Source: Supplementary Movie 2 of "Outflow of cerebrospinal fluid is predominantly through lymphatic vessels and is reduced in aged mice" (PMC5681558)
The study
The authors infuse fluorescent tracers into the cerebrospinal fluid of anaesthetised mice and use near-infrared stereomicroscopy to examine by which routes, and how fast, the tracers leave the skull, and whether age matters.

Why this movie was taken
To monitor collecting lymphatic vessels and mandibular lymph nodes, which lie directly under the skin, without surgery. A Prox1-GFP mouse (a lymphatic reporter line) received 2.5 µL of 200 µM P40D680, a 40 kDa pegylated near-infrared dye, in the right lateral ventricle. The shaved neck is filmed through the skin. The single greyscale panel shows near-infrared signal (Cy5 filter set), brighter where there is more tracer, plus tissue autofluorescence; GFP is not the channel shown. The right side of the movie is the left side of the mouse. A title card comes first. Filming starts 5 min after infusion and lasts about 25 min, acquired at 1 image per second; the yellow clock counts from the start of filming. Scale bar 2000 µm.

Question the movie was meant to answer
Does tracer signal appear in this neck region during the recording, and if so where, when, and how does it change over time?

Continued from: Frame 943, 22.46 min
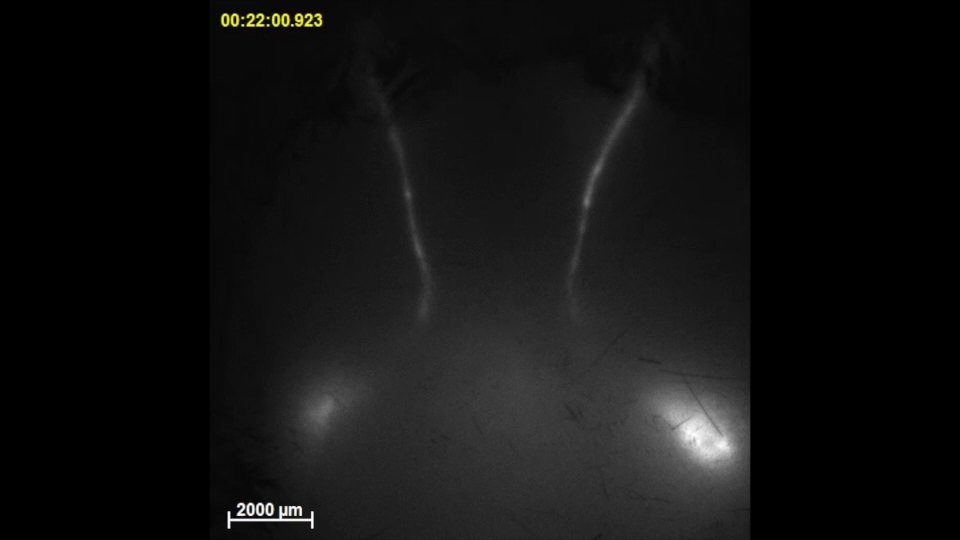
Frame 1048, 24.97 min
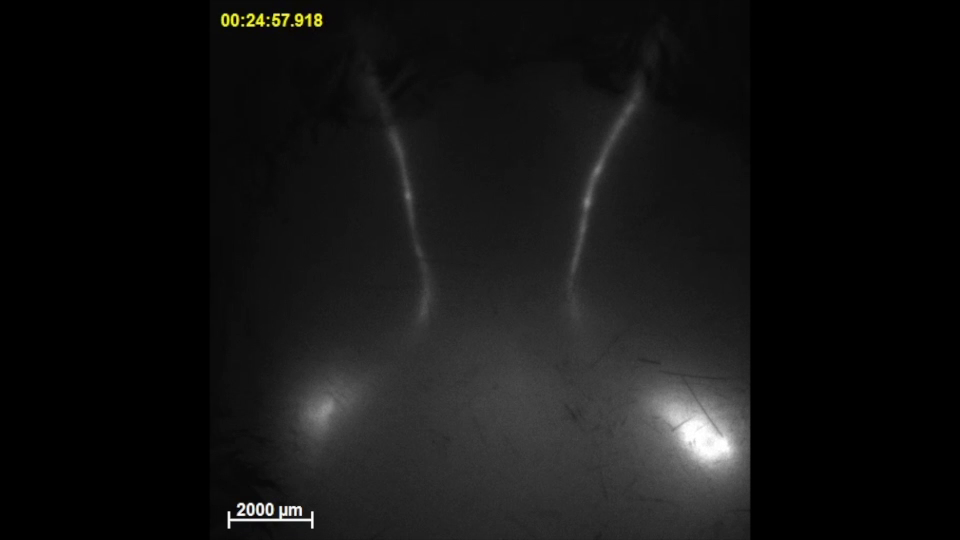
Both mandibular nodes are still gaining P40D680 as filming ends, about 30 min after infusion, so delivery continues to outpace loss. The left node's core has reached display white over a widening area, so its apparent slowing there cannot be taken as clearance; its unsaturated edge keeps rising. The medial, snoutward neighbour has become a broader, brighter shoulder, which could be a second node or lobe, a deeper afferent vessel or scattered light. The right node also brightens, proportionally more than the clipped left core, but remains dimmer.

The collectors have not levelled off. Averaged over half-minutes, contrast over the skin rises by about a quarter on the right and 40% on the left, so lymph reaching the neck is probably still becoming richer in tracer. Around this rise, each vessel brightens and dims from sample to sample, independently of the other: near 23 min on the clock the right one brightens while the left dims. A shared change in lighting would not explain this, whereas independent pumping of uneven lymph probably would, though the sampling is too sparse to give a contraction rate.

The system is therefore still in its loading phase: neither vessels nor nodes have peaked, and no clearance has been seen. The tracer's exit sites from the skull remain outside this view.

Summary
CSF leaving the skull can enter lymphatics, whose collecting vessels carry it to nodes. In this anaesthetised mouse, P40D680 probably took that route from the ventricle to the jaw.

On the filming clock (add 5 min for time since infusion), no vessel or node stood out at 3 min 40 s. A broad midline glow then began to rise at about 4 min, probably from tracer deep in the head or neck. A patch on the mouse's left became detectable at about 6 min and grew into a rounded mandibular node. The right collector was barely detectable by 6.5 to 7 min and easy to see by 8 to 9 min. The right node began at about 9 min and was clear by 12 to 13 min. The left collector was first measurable at about 10 min and plain by 11.6 to 12.2 min.

Both nodes and both collectors then kept brightening to 25 min, so lymph was still delivering tracer faster than the nodes lost it. The collectors also fluctuated independently around that rise. Skin away from the midline stayed flat until about 11 min, which favours lymph over blood; its later brightening was probably mostly scattered light.

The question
Yes. The movie clearly shows tracer signal arriving in the neck, in paired collectors and both mandibular nodes. The 6.67 min frame is a near-empty baseline. By 16.14 min, both collectors and the left node are evident and the right node is filling; by 24.97 min, all four are brighter, the left node most. First node signal became detectable about 11 min after infusion and obvious by about 12 min.

The movie only partly answers how fast or by which route CSF leaves. Skin may hide early tracer, only the right collector can be followed, faintly, toward a node, the skull exit sites are out of view, no clearance phase is seen, and this is one animal without an age comparison.

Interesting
First, the midline glow rose before any node or vessel and doubled by about 22 min. Its early, local rise points to a deep source, such as CSF beneath the brain, which other work shows filling within about 15 min of the start of infusion (PMC8855808), or deep lymphatics. I am confident of the rise but not of the source. Imaging the same region after removing skin and muscle, or in cross-section, would decide.

Second, the left node, opposite the infused ventricle, filled first, about 4 min before its superficial collector could be detected, whereas on the right the collector came first. An unseen afferent, perhaps from another exit route, may have supplied the left node. I am moderately confident, since faint lymph in a thin vessel could be missed. Imaging exposed, GFP-marked vessels or tying off the collector would test it.

Third, beads stayed at fixed places along both collectors while brightness fluctuated independently on the two sides. This could mean valve-bounded segments pump independently. I am fairly sure of the variation, but not of contraction. Kymographs from the full 1 Hz recording, GFP imaging of valves, and drugs altering lymphatic contraction would test it.

